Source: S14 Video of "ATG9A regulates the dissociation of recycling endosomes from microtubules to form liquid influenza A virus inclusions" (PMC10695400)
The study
The authors work on influenza A virus in human A549 lung epithelial cells. They ask how recycling endosomes carrying the host protein Rab11a, and the viral inclusions that form with them in infected cells, relate to the endoplasmic reticulum and microtubules, and whether the host protein ATG9A plays a part.

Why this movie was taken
It is the uninfected (mock) control with ATG9A depleted, one of four conditions (control or ATG9A siRNA, infected or mock). A549 cells stably expressing low levels of GFP-Rab11a wild-type were treated with ATG9A siRNA for 48 h, then mock-infected (no virus) and filmed live 8 h later. Magenta: GFP-Rab11a, marking Rab11a endosomes. Green: SiR-Tubulin dye (200 nM), marking microtubules. Single panel, spinning disk confocal, 2 s per frame for 10 min; printed clock 00:00 to 10:00 (min:s), shown twice. Scale bar 10 µm.

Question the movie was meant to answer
In uninfected cells depleted of ATG9A, what do Rab11a structures look like, how are they distributed, and how do they move relative to microtubules?

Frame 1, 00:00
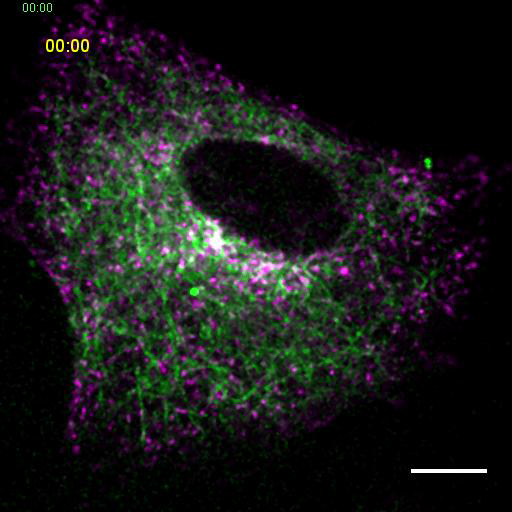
This A549 cell keeps a recycling system running: Rab11a, a small GTPase, marks endosomes that return internalised cargo to the plasma membrane. In other cells these vesicles travel on microtubules, with dynein drawing them toward the perinuclear recycling compartment, kinesins carrying them outward, and myosin V taking over in the actin-rich cortex. Influenza A is known to divert this pathway, loading its genome segments onto Rab11a membranes that then gather into viral inclusions. Here there is no virus, and ATG9A, a lipid scramblase that itself cycles through Golgi and endosomal membranes, has been depleted by siRNA, so the movie tests whether its loss alone alters Rab11a endosomes or their transport.

At the start, the endosomes look dispersed and small: GFP-Rab11a sits in many separate puncta and a few short rods, from the nuclear border to the cell margins, with no large inclusion-like bodies. They are densest beside one flank of the nucleus, where tubulin signal is also brightest, probably the recycling compartment around the centrosome. Microtubules form a dense mesh through the cytoplasm, with filaments reaching toward the periphery, while the outermost rim holds mostly Rab11a puncta. Many puncta lie on or near filaments, but in such a crowded network overlap does not prove attachment; movement will have to show that.

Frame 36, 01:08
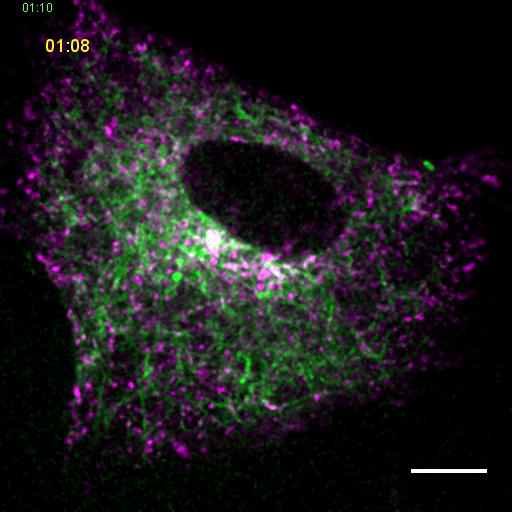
The recycling system is turning over without changing its overall layout. Within about 12 s, the Rab11a puncta and short rods are rearranged across the cytoplasm, yet the population stays dispersed from nucleus to margins. Endosomes are therefore still mobile with ATG9A depleted, and inward and outward traffic probably roughly balance. Bright puncta lie only about 1.6 µm apart, so at 2 s per frame single vesicles cannot be followed reliably, and motor-driven runs cannot be separated from local jiggling or passage through the focal plane. A few larger Rab11a spots appear near the lower margin and beneath the nucleus, but nothing yet shows them to be lasting inclusions.

The bright Rab11a- and tubulin-rich focus beside the nucleus holds its place, supporting a recycling compartment around the centrosome. Microtubules divide into two kinds: a straight filament running to the lower edge keeps its position throughout this minute, while short curved stretches beside it change and stand out by 01:08. SiR-tubulin, derived from docetaxel, can stabilise microtubules and may add to that persistence. A round body filled with tubulin dye, below the recycling compartment, darts about 2.7 µm sideways between 01:00 and 01:04, faster than local jiggling and compatible with motor transport.

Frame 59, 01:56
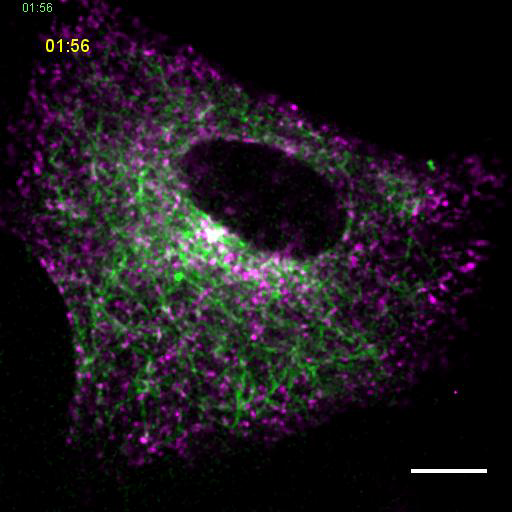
Rab11a endosomes cluster only briefly in this uninfected, ATG9A-depleted cell. The larger spots noted at 01:08 beneath the nucleus and at the lower margin are no longer distinct bodies by 01:56, and the area beneath the nucleus now holds many separate small puncta. Another compact cluster, in the cytoplasm below the perinuclear focus, stayed in place from about 01:32 to 01:40, looked looser at 01:48 and was gone by 01:56. These were probably vesicles meeting and then separating or leaving the focal plane, rather than lasting inclusions; fusion cannot be judged at this resolution.

The perinuclear Rab11a- and tubulin-rich focus persists, so the recycling compartment keeps its position while the endosomes around it exchange. Microtubules are still being rearranged: the curved stretch at 01:08 is lost, and longer filaments now converge toward the lower margin. The nucleus and cell edge barely move, so whole-cell drift is not the cause, though small focus shifts could contribute.

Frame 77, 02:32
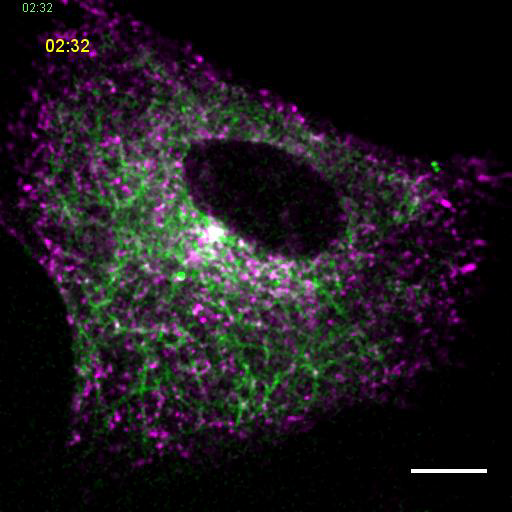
Rab11a traffic behaves differently at the cell's edge than in its interior. At the pointed margin beyond the far end of the nucleus, Rab11a lies in elongated bodies, one about 2 µm long, oriented roughly toward the cell edge. That one occupies nearly the same place at 01:56 and from 02:20 to 02:32, so it may be a tubular endosome or tethered vesicles. Little tubulin is visible there. Actin-based holding is possible but untested here; in HeLa cells myosin-Vb holds peripheral endosomes in this way (PMC2533098). Deeper in, puncta still rearrange between samples. A small Rab11a group below the perinuclear recycling compartment appears by 02:26 and remains at 02:32, too briefly to call it an inclusion.

Microtubules also keep changing shape around the stable perinuclear focus. By 02:32 one straight filament carries overlapping Rab11a signal, compatible with transport but not proof of it. The round tubulin-dye body nearby is mobile: it shifts about 2 µm outward by 02:16, then darts about 2.6 µm back within 4 s by 02:20. It is probably dye taken up in a vesicle rather than a microtubule structure, and such short fast steps fit motor transport.

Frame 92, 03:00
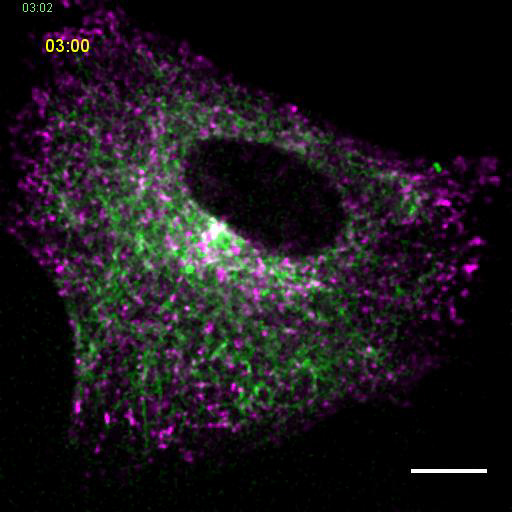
Rab11a clustering remains reversible in this uninfected, ATG9A-depleted cell. The small group below the recycling compartment, still distinct at 02:36, had lost its form by 02:40, so it did not mature into a lasting inclusion. By contrast, the Rab11a body at the pointed margin stays near its earlier position through 03:00, though it looks shorter, strengthening the case that some peripheral endosomes are held locally.

Microtubules probably guide the endosomes near the lower margin: by 03:00 several short Rab11a rods lie parallel to straight filaments running toward the edge. Shared alignment fits tubules or vesicles on tracks, but does not show runs. The filament carrying Rab11a signal at 02:32 is not retained, so that overlap was brief or left focus.

The recycling compartment keeps its place while Rab11a puncta beside it rearrange. It looks less compact at 03:00, with a tubulin-rich patch separating from Rab11a signal; a focus change could explain this, so dispersal cannot be claimed.

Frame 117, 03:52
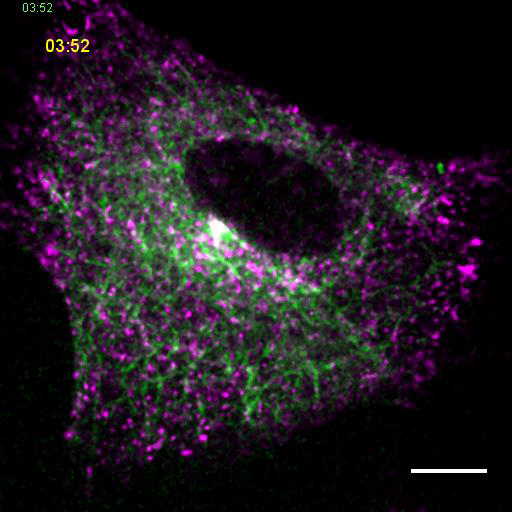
Rab11a endosomes keep exchanging around a stable centre. The recycling compartment is compact again by 03:08 and stays so through 03:52, with strong overlapping Rab11a and tubulin signal, so its looser look at 03:00 was transient or a focus effect, not dispersal. Puncta around it rearrange between samples, and the parallel Rab11a rods near the lower margin give way to mostly rounder puncta. No lasting inclusion-like body forms in the interior.

Some microtubule tracks outlast the endosomes near them. A straight filament running toward the lower edge stays in nearly the same place throughout, and a thicker tubulin-rich strand nearby also persists to 03:52; SiR-tubulin may stabilise these tracks.

One organelle moves inward: the round dye body, held near one spot until 03:30, advances about 3 µm toward the recycling compartment by 03:44 and then cannot be told from the dense tubulin signal around it. This fits dynein-driven transport, although no motor is labelled.

At the pointed margin, the held Rab11a body remains and looks broader and irregular by 03:52. Rab11a signal there is more than twice that around 00:50, perhaps because neighbouring vesicles joined it.

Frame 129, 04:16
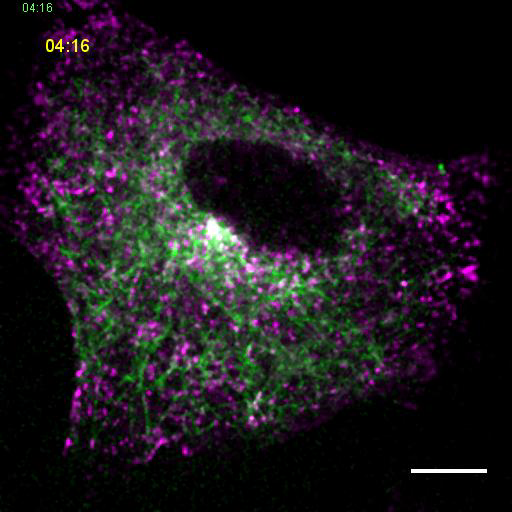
Rab11a endosomes continue to regroup on a scale of seconds without building a lasting inclusion in this uninfected, ATG9A-depleted cell. An elongated Rab11a body in the lower cytoplasm stands out at 04:04 but is not retained at 04:08. Nearby, a Rab11a spot holds its place from 04:08 to 04:12 and lies within a looser group by 04:16, probably separate vesicles meeting near one site.

Microtubules offer tracks that persist longer than these groupings. The thick tubulin-rich strand near the lower margin stays in place through 04:16, and Rab11a signal overlaps its outer end from 04:12 to 04:16, where vesicles could be pausing or changing tracks. The straight filament toward the lower edge also holds its position, with elongated Rab11a bodies beyond its tip at 04:16; this fits delivery to the cortex, but no run is resolved.

The recycling compartment and the held Rab11a body at the pointed margin both stay in place, although the latter now looks more compact.

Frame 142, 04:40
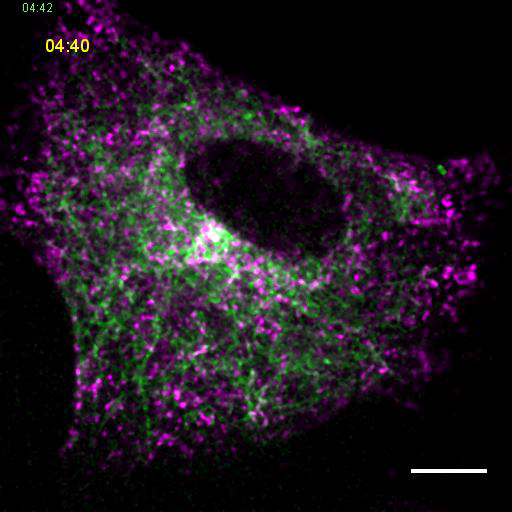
Rab11a endosomes still gather and disperse within seconds, but some do so at recurring sites. The group in the lower cytoplasm was densest at 04:20, had loosened by 04:24 and then lost its form, so it too built no lasting inclusion. Another Rab11a group sits at the inner end of a microtubule running toward the lower edge at 04:36, close to where one lay at 04:16. Vesicles may pause or change tracks there, though chance crowding is possible. That microtubule is clearest at 04:36 and fainter by 04:40, probably from a focus change, since a filament in nearly the same place was visible at 04:16.

Along the concave lower flank, Rab11a forms a long streak parallel to the edge at 04:20 that has broken into puncta by 04:40, so it was probably a row of vesicles. The Rab11a body at the pointed margin outlasts it. The recycling compartment holds its position but looks looser at 04:40, as it did briefly at 03:00.

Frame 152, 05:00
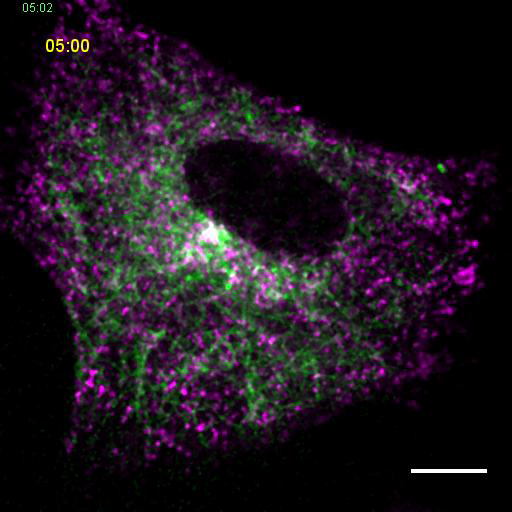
Microtubules near the lower cell edge form a more durable scaffold than the Rab11a endosomes moving among them. Two tubulin-rich strands running toward that edge stay recognisable from 04:40 to 05:00, though the inner end of one bends and splays. They are probably small bundles, perhaps stabilised by SiR-tubulin. Around them Rab11a puncta are rearranged at every sample: a short rod at 04:52 and a curved body at 04:58 are each soon lost, so clustering remains reversible in the interior.

Rab11a signal lasts longer near the edge. Rods and puncta keep occupying one stretch beside the concave lower flank, and the body at the pointed margin becomes a broader patch about 2 µm across by 05:00, perhaps neighbouring vesicles packing together; fusion is not resolved.

The recycling compartment is compact again by 04:52, so its looseness at 04:40 was also temporary or a focus effect. A round tubulin-dye body appears below it at about 04:52, rests until 04:58 and then shifts nearly 2 µm toward the nucleus by 05:00. It is probably a dye-filled vesicle that came into focus and then moved within the plane.

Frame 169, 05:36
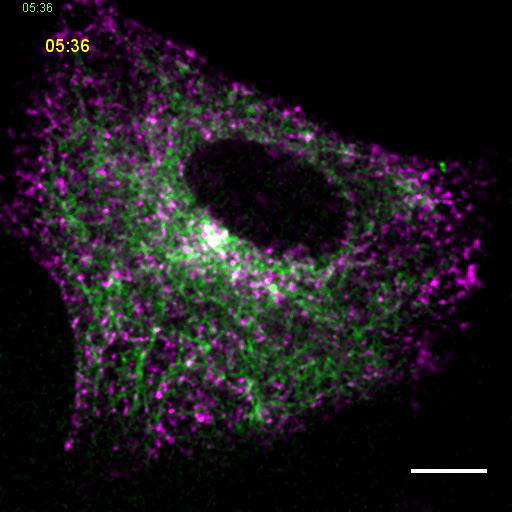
Organelle traffic stays active in this ATG9A-depleted cell, and one compartment now shows directed movement. The round tubulin-dye body below the recycling compartment rests near its 05:00 position until about 05:12, then runs about 5 µm along the nuclear flank within roughly 6 s and stops there until 05:36. Its mean speed in the run, about 0.8 µm/s, fits motor transport followed by a pause; the motor and track are unresolved. Faint dye signal already lay at the stopping place, so another dye-filled vesicle may sit beside it.

Rab11a endosomes still regroup reversibly. The bright group by the concave flank is gone by 05:08. At the pointed margin, the broad patch persists to about 05:20, then narrows to an elongated body with separate puncta and rods inward of it by 05:36. This favours a loose cluster of tethered vesicles over a fused inclusion.

The two microtubule strands and the recycling compartment keep their places; one strand, forked at 05:12, has a Rab11a punctum at its inner end at 05:36.

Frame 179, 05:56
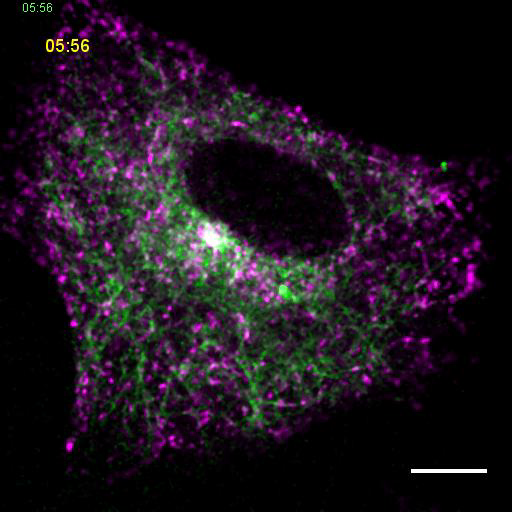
Rab11a endosomes are again held longest at the cell's corners. The body at the pointed margin keeps its position throughout and by 05:56 forms an elongated patch about 3 µm long, parallel to the edge. A second Rab11a spot also stays at the tip of the lower corner, below the concave flank, from 05:36 to 05:56. Local retention is therefore not peculiar to one site; actin-based tethering would explain both but remains untested. In the interior, puncta and short rods are still rearranged between samples, with no lasting inclusion.

The dye-positive body along the nuclear flank rests until about 05:50, appears stretched at 05:52 and lies about 1.3 µm farther from the recycling compartment by 05:56. This fits stop-and-go transport, although a second dye-filled vesicle beside it could add to the apparent shift.

The recycling compartment stays compact. Both microtubule strands remain recognisable, one fainter by 05:56, and a Rab11a rod lies near the inner end of the other.

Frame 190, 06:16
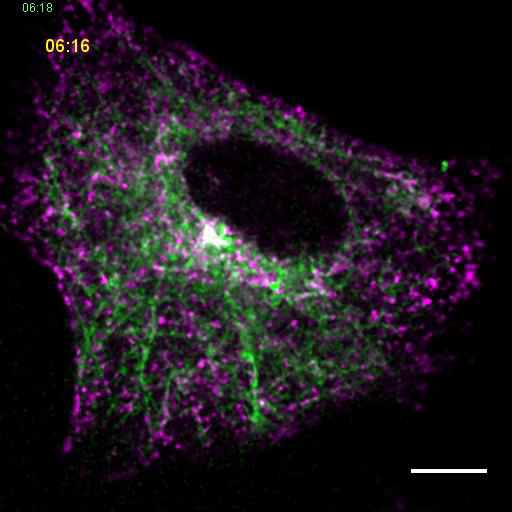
Rab11a endosomes and microtubules now share some of the same paths. Near the lower edge, a curved filament beside the left-hand tubulin-rich strand carries overlapping Rab11a signal at 06:12 and 06:16, and by 06:16 Rab11a also lies in thin lines along filaments at both ends of the nucleus. This fits tubules or rows of vesicles on tracks, but no run is resolved. The two established strands keep their positions and stand out more sharply by 06:16. The one that had faded at 05:56 was therefore not lost, and its fading was probably a focus effect.

The dye-positive body along the nuclear flank sits about 1.4 µm closer to the recycling compartment by 06:08 and looks ring-like, as a vesicle would. Its earlier outward shift has reversed, as in back-and-forth motor transport, unless two neighbouring vesicles are involved.

At the pointed margin the held Rab11a body becomes more compact in place, and the lower-corner spot persists but dims. The recycling compartment stays compact, and no lasting inclusion forms in the interior.

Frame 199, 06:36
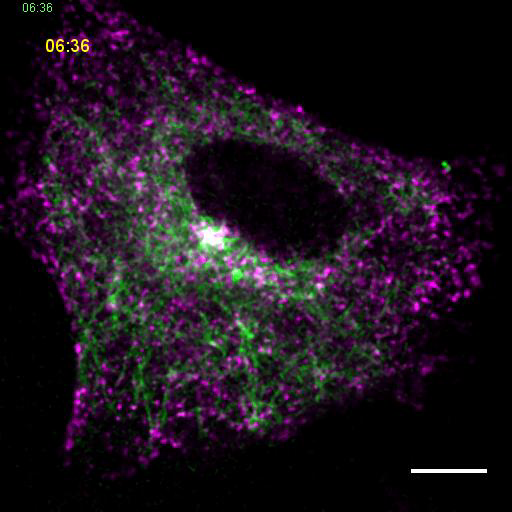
Inward transport stands out now. The round dye-positive body that earlier moved outward along the nuclear flank travels about 5 µm back toward the recycling compartment, stopping about 6 µm short of it. It barely shifts until 06:20, covers roughly 3 µm by 06:24 (about 0.75 µm/s), slows, then advances again by 06:36. Its continuous path supports one vesicle moving back and forth, probably by dynein pulling inward and kinesin outward, although neither motor nor track is identified.

Rab11a endosomes remain dispersed and still regroup reversibly. A branched Rab11a line on filaments near the lower edge at 06:30 is breaking up by 06:36, and the lines at the nuclear ends have given way to puncta. At the pointed margin, the long-held body has loosened into separate puncta, strengthening the case for a cluster of tethered vesicles rather than an inclusion.

The right-hand tubulin-rich strand, straight until 06:24, looks bent and interrupted by 06:36, from buckling or focus. The recycling compartment holds its place.

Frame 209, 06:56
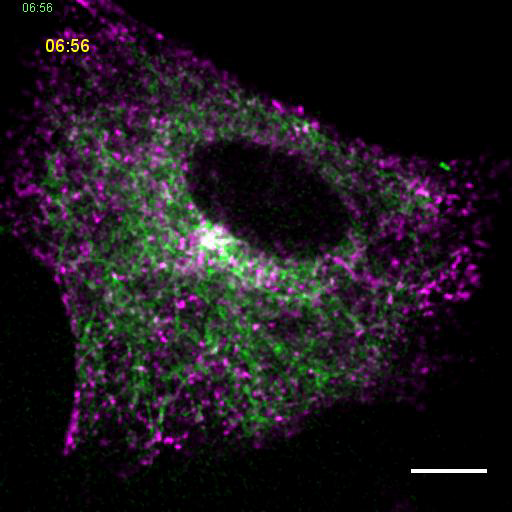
The dye-positive body completes its inward trip: it covers roughly 3.5 µm more between 06:36 and 06:44, about 0.5 µm/s, and stops about 2.5 to 3 µm from the centre of the recycling compartment. A round dye body remains at that edge through 06:56, so the vesicle seems to dock beside the compartment rather than merge with it. This fits dynein-driven transport toward microtubule minus ends gathered there, although no motor is labelled. Since the body carries tubulin dye it says little about Rab11a traffic itself.

Rab11a endosomes still show short pauses rather than inclusion growth. A small pair about 10 µm below the compartment stays nearly in place from 06:50 to 06:56, while an elongated body beside it at 06:50 has broken up by 06:52. At the far end of the nucleus, Rab11a forms a line by 06:56, either a tubule or vesicles in a row. Rab11a at the lower corner becomes a continuous streak along the edge, with about twice the signal of 05:30, extending the retention seen there.

The right-hand microtubule strand is only faint in its inner part around 06:50, while a thinner filament between the two strands has become distinct.

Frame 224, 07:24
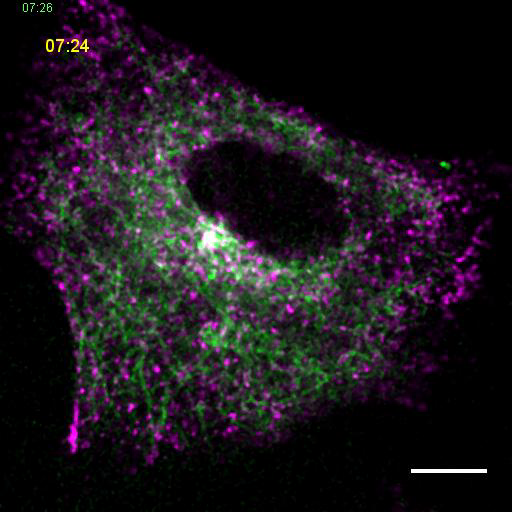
Rab11a endosomes and one microtubule are aligned most clearly so far. At 07:12 a short Rab11a rod lies at the inner end of the filament between the two older strands, and by 07:16 a row of Rab11a puncta extends about 8 µm inward from that end. Averaged over about 10 s, the filament itself bends and continues in the same direction, so the row probably follows it. A separate Rab11a line about 5 µm long also appears below the recycling compartment. Both have lost their form by 07:20. Vesicles probably line up on shared tracks or short-lived tubules break up, though single runs remain unresolved.

This filament and the left strand outlast these lines, and the left one is a smooth curve at 07:24, so it can bend without being lost. The inner part of the right-hand strand, in contrast, can no longer be traced after about 07:00, from depolymerisation, sliding or leaving focus. The Rab11a pair below the compartment disperses soon after 06:56, while Rab11a streaks and clusters persist at the lower corner and pointed margin; at the corner the signal reaches about three times that of 05:30.

A small dye-positive body stays about 4.5 µm below the compartment's centre, while the vesicle that arrived at 06:44 is still visible at the compartment's edge. The two are therefore different vesicles.

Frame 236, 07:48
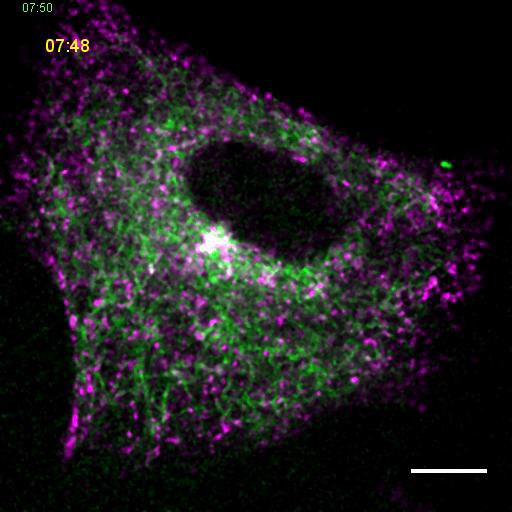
Rab11a and microtubules overlap repeatedly near one spot, about 9 µm from the recycling compartment on the side toward the concave flank. A compact double-positive body lies there around 07:28, is indistinct for about 10 s, then shows in most frames from about 07:40 to 07:48, within 1 µm of the first. Vesicles may pause repeatedly on one track, or one tethered vesicle may drift through focus. A similar overlap at the inner end of the filament between the two older strands at 07:40 is gone by 07:44, so contact there is briefer. Interior Rab11a groups remain reversible: one bright at 07:28 disperses by 07:32.

The left strand and this middle filament bend and vary in sharpness but remain through 07:48, while only the outer end of the right-hand strand is still faintly visible. A straight filament below the compartment holds its place from about 07:32 to 07:44, another track outlasting nearby vesicle groups. Both the small dye-positive body below the compartment and the vesicle docked at its edge stay put through 07:48.

Retention at the cell edge continues: the lower-corner Rab11a streak persists, with puncta lining the adjoining flank at 07:48, while the pointed margin holds separate puncta and rods. The recycling compartment stays compact.

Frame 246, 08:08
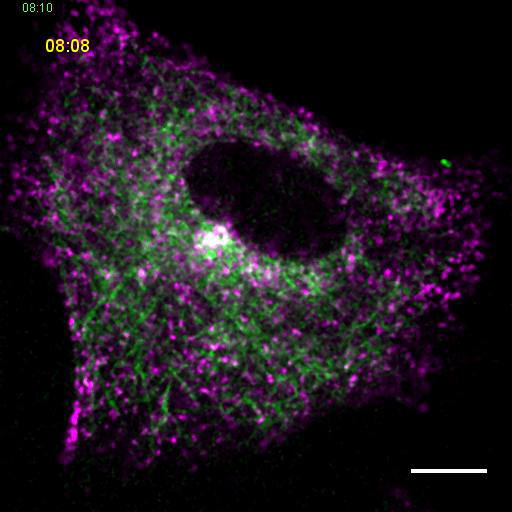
Microtubules linking the cell centre with the concave flank now come into view as likely tracks for Rab11a endosomes. By 08:08 straight, slanting filaments, one about 9 µm long, run from below the recycling compartment toward that flank. Rab11a puncta lay roughly along this path at 08:04, and a Rab11a spot holds near its inner end through 08:08. That spot is within about 1.5 µm of the double-positive body noted at 07:48, which was still present at 07:56 but not at 08:00. Vesicles probably pause repeatedly where tracks meet, though the filaments' sudden clarity could be a focus shift rather than growth, and no run is resolved.

Away from this site, Rab11a grouping remains brief: an elongated body below the compartment appears around 08:04 and is lost by 08:08. The left microtubule strand and the filament beside it persist, as do the compact recycling compartment and the Rab11a streak at the lower corner, which is now near its brightest. No lasting interior inclusion forms.

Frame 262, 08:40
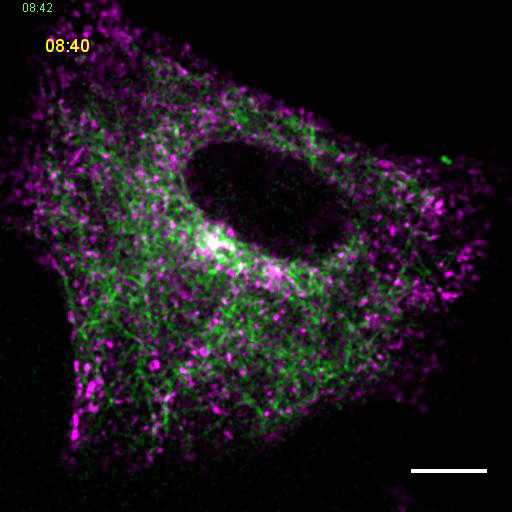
Rab11a endosomes build one of the clearest interior clusters so far, then lose it. About 9 µm below the recycling compartment, puncta gather by 08:20 into a compact body about 2 µm wide at 08:24, which loosens by 08:32 and is gone by 08:36. Even this large group therefore lasted about 15 s, more like vesicles meeting and separating, or leaving focus, than a stable inclusion.

A second Rab11a accumulation lasts longer. Along the nuclear flank, about 9 µm from the compartment, a short rod at 08:24 becomes a broader patch that remains at 08:40, perhaps a local stop on perinuclear tracks. A ring-like Rab11a body about 10 µm inside the lower edge at 08:40 could be one larger endosome or several puncta around a gap.

The slanting filaments toward the concave flank reappear around 08:24, favouring focus over turnover. The filament beside the left strand persists, with Rab11a at its inner end by 08:40, and the outer end of the right-hand strand is distinct again near its old position. The lower-corner streak resolves into separate rods and puncta, so it was probably a row of held vesicles.

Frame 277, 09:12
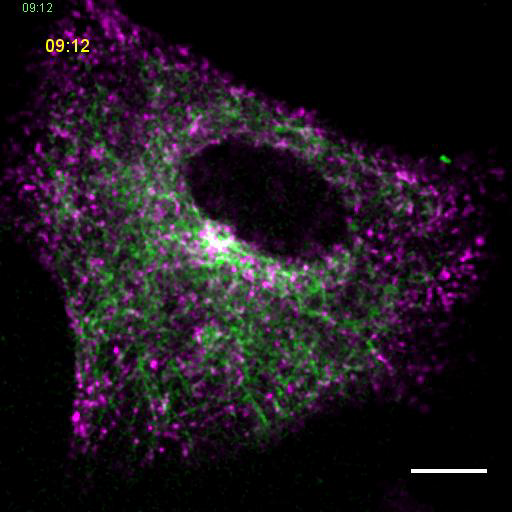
The interior of this ATG9A-depleted cell can hold a Rab11a endosome for longer than most groupings here last. The ring-like body, about 10 µm inside the lower edge, is recognisable in nearly the same place from 08:40 to 09:12, less distinct around 08:56, and looks compact by the end. Around 09:08, filaments that fan toward the edge converge within about 1.5 µm of it, so it may be a larger endosome or vesicle cluster paused at a microtubule crossing. This qualifies my picture of purely brief interior grouping, but one small body that does not grow is not an inclusion.

The Rab11a patch along the nuclear flank instead breaks into separate puncta by 09:12. At the lower corner one bright Rab11a spot stays fixed from 08:52, while the rods inward of it give way to puncta and the total signal there falls by about a third from its maximum, so retention at the edge is reversible too.

The outer end of the right-hand microtubule strand persists and is straight by 09:08. At 09:12 a Rab11a rod lies in line with a filament slanting from the nuclear flank toward the margin, compatible with transport along it, though no run is resolved. The recycling compartment stays compact, with a round dye-filled vesicle still docked at its edge.

